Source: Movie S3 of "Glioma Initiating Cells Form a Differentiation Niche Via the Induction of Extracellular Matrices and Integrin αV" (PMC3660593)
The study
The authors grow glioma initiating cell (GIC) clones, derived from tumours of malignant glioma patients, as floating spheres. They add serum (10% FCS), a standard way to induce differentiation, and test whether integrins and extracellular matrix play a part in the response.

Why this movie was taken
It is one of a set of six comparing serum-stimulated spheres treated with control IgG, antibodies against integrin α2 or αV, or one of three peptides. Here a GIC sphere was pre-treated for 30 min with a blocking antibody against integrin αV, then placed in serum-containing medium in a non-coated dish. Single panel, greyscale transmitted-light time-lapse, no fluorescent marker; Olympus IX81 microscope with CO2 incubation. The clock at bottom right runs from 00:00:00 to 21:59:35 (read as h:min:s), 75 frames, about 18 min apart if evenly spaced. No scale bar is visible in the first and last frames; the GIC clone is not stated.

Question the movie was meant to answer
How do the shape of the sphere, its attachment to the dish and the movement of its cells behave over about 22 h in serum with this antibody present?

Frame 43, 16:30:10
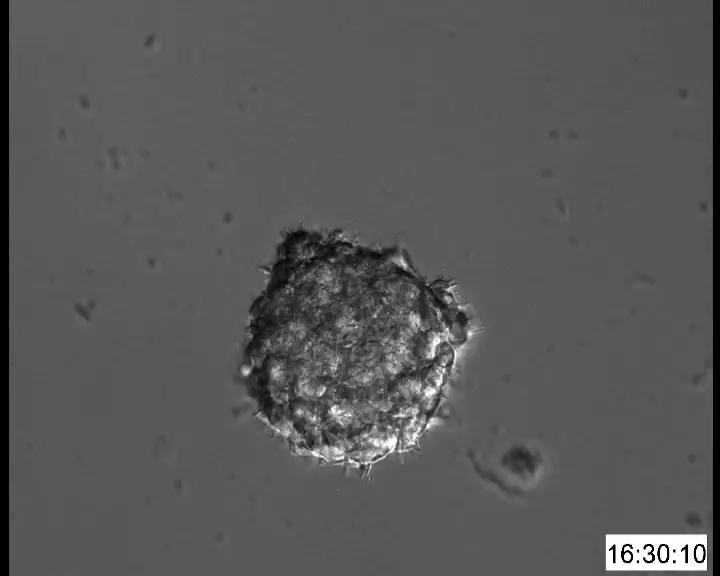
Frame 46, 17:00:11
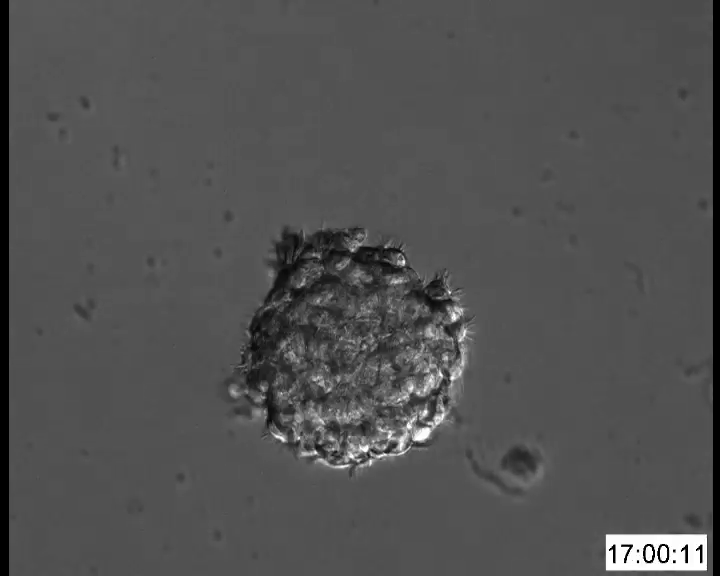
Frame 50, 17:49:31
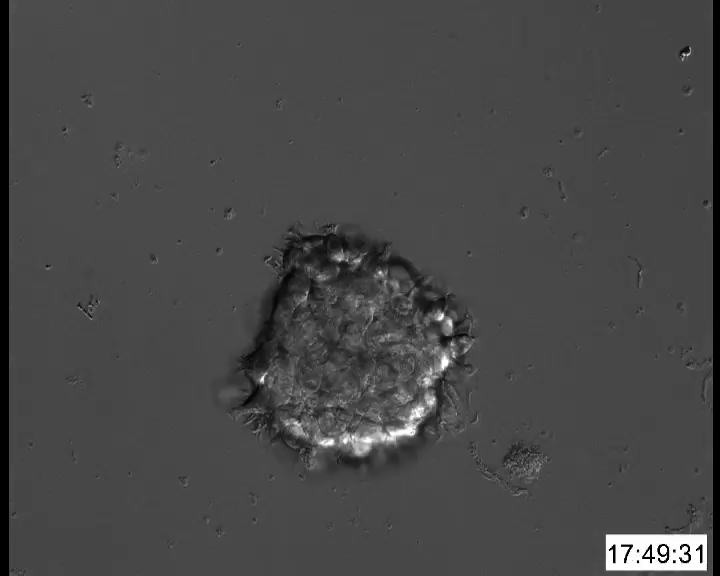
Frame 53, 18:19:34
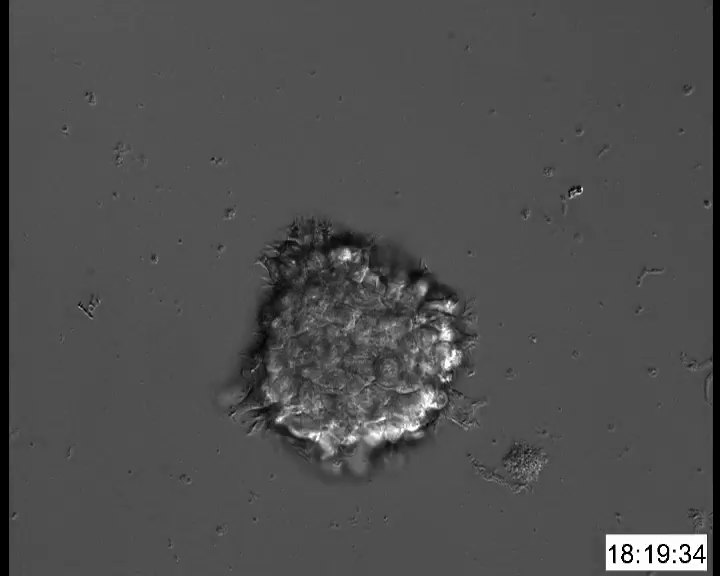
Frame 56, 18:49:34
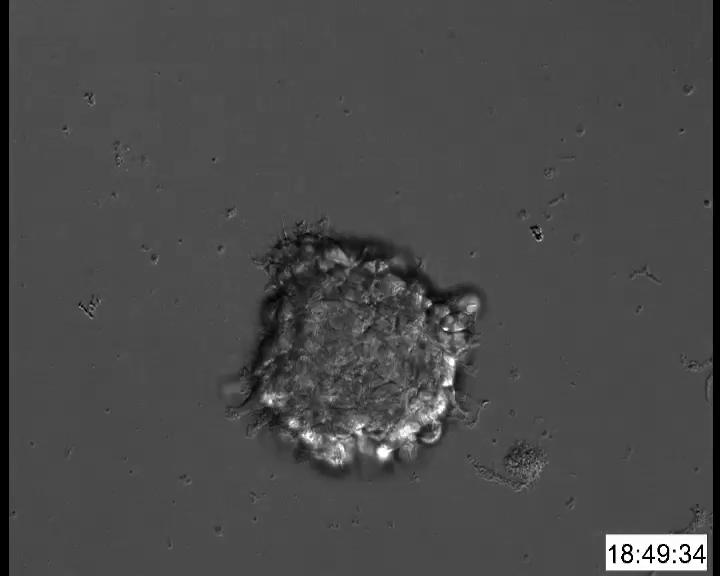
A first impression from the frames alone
Spreading escapes αV blockade at one persistent site, where cell bodies follow their tufts outward. Seen: a spiky knob appears at about 16:00 and is a ragged, downward-reaching cluster by 17:00. In dish-level focus from 17:49 it shows tufts, which splay and branch by 20:19. Rounded bodies fill the site at 21:09 and angular cells stand there by 21:39, one of them a wedge-shaped foot at 21:59. The outer edge does not fall back, unlike most other protrusions. Inference: grip is not reduced evenly around the sphere; one group of cells gains stable adhesion and advances through a tuft, rounding and flattening sequence. Candidate causes are a subset of cells with more β1 or residual αV, local deposition of matrix by the cells, or waning antibody. A global loss of blockade would be expected to release several flanks together; the flank above the lone body also improves late, so partial waning remains possible.

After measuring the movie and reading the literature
Antibody-blocked tumour sphere spreads late, at several sites
One glioma cell sphere given an integrin αV antibody does form a lasting lobe that grips the dish and carries cells outward, but it also grips elsewhere, and spheres that were not blocked start in the same patchy way, only hours earlier and much further.

Tests first: there is one αV-treated sphere on film, no re-dosing, no stain for integrins or matrix, and no dish-level focus before 17:49. The cause of any late grip is therefore untested.

The sphere stays nearly round for most of a day in serum, then begins to grip the dish. The first reader picked out the upper end, where a ragged corner becomes a lobe, and proposed that one special group of cells escapes the block. The lobe is real. It shows a corner at about 16:00, a downward cluster by 17:00, tufts in dish focus at 17:49, splayed tufts by 20:09 and angular cells by 21:39, and ends about 43 px beyond the earlier rim. Its special steadiness is weaker than it looks: in a hand-chosen sector it falls back only 1.8 px, but in fixed 30° sectors 5.2 and 9.6 px, while some late-rising flanks fall back less.

Nor is it the only site. A blurred foot recurs at the lower left from about 12:00, and a branching foot stands there when focus is lowered. In that first dish-level frame three flanks carry feet. By the end 82% of the rim has moved out.

The other movies decide the meaning. All five start at discrete feet, and in four of five cells follow into arms. At matched extent, 40 px, the αV sphere has four peaks and 29% of its extension in the best 60°, within the range of the four freely spreading spheres: two to five peaks, 26-33%. It reaches that extent at 21:09, against about 13:50 to 15:00, and ends at a median of 24 px against 77-122 px.

Some measurements lean the other way. At 30 px the αV sphere is slightly more one-sided (38%) than those four (26-33%), and the RGD-peptide sphere, the other αV-type block, is the most one-sided (42-46%, one peak), although it drifts and touches the frame edge. Cell bodies also advance most clearly at the upper lobe.

I read this as ordinary patchy spreading, delayed and weakened by an incomplete block (about 75%). Residual αV, fading antibody, or other integrins on self-made matrix may each contribute.

The paper reports inhibition and does not discuss late spreading in the passages read. Fig. S3 prints this very sphere at 22:59:35 with the lobe and tufts on other flanks; Fig. 3D appears to show a second αV sphere with protrusions round much of its rim. Adhesion despite αV block is known elsewhere. Only the timing and site description are left as new.

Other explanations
1. One special group of cells escapes (more β1 or residual αV): about 10%. For: clearest body advance; both αV-type blocks are the most one-sided at 30 px (38% and 46%, n = 1 sphere each). Against: another foot appears earlier, 3 flanks carry feet at f50, controls are similarly patchy at matched extent; no marker.
2. Fading antibody or newly made αV: 35-40% as a contributor, untested. For: pre-treatment is the only dosing described (30 min), αV rises in serum, several flanks lengthen after f64. Against: timing alone cannot separate it from slow residual adhesion.
3. Other integrins on self-made matrix: about 30% as a contributor, untested. For: αV block has no effect on laminin- or COL4-coated dishes. Against: β1, α5 and α6 antibodies alone did not stop spreading (Fig. S3); none was combined with αV.
4. Focus artefact: rejected for the lobe (visible both sides of f50), but it probably explains why the lobe looked first and alone.
5. Rolling of a bump into profile: under 5%; the base keeps one dish position f40-75.
Rivals 2 and 3 are possible causes of the incomplete block in the best explanation, so the figures are not exclusive.

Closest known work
Nearest: PMC3660593 (source; opened in passages and figures): same sphere and antibody; reports inhibition and prints the residual protrusions without discussing them. Left as new: only the timing and the site-by-site description in this one sphere.
PMC5908975 (opened in passages): cilengitide detaches primary glioma stem-like cells but not U87-derived ones on fibronectin. Same: dependence on αV is incomplete and varies by cells. Differs: drug, coated plates, no start sites.
PMC5290147 (opened in passages): in fibroblasts, blocking αV raises adhesion to a fibronectin fragment to the level of α5β1-only cells. Same: adhesion despite αV block. Differs: single cells, at most two minutes.
PMC5691206 (opened in passages): aggregates on fibronectin spread as a cell film fed from the aggregate and pulled by edge cells. Differs: no integrin block.
PMC11070088, PMC5308720, PMC12442610: seen in search only.

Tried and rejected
First radial map was contaminated by the lone body at 300-340°; masked and repeated. 'Upper lobe is the steadiest sector' did not hold in fixed 30° sectors, so that claim is dropped. Drift is about 3 px or less except at the refocus. Frame differences show no identical consecutive frames in the αV movie (minimum 0.0149, median 0.0269); GRGDTP f48-49 are nearly identical (0.0018). The same outline measure finds the obvious arms in the four freely spreading spheres. GRGDTP angular values are unreliable (drift, frame edge). The search found no paper mapping start sites in αV-blocked glioma spheres; it covers only open titles and abstracts.

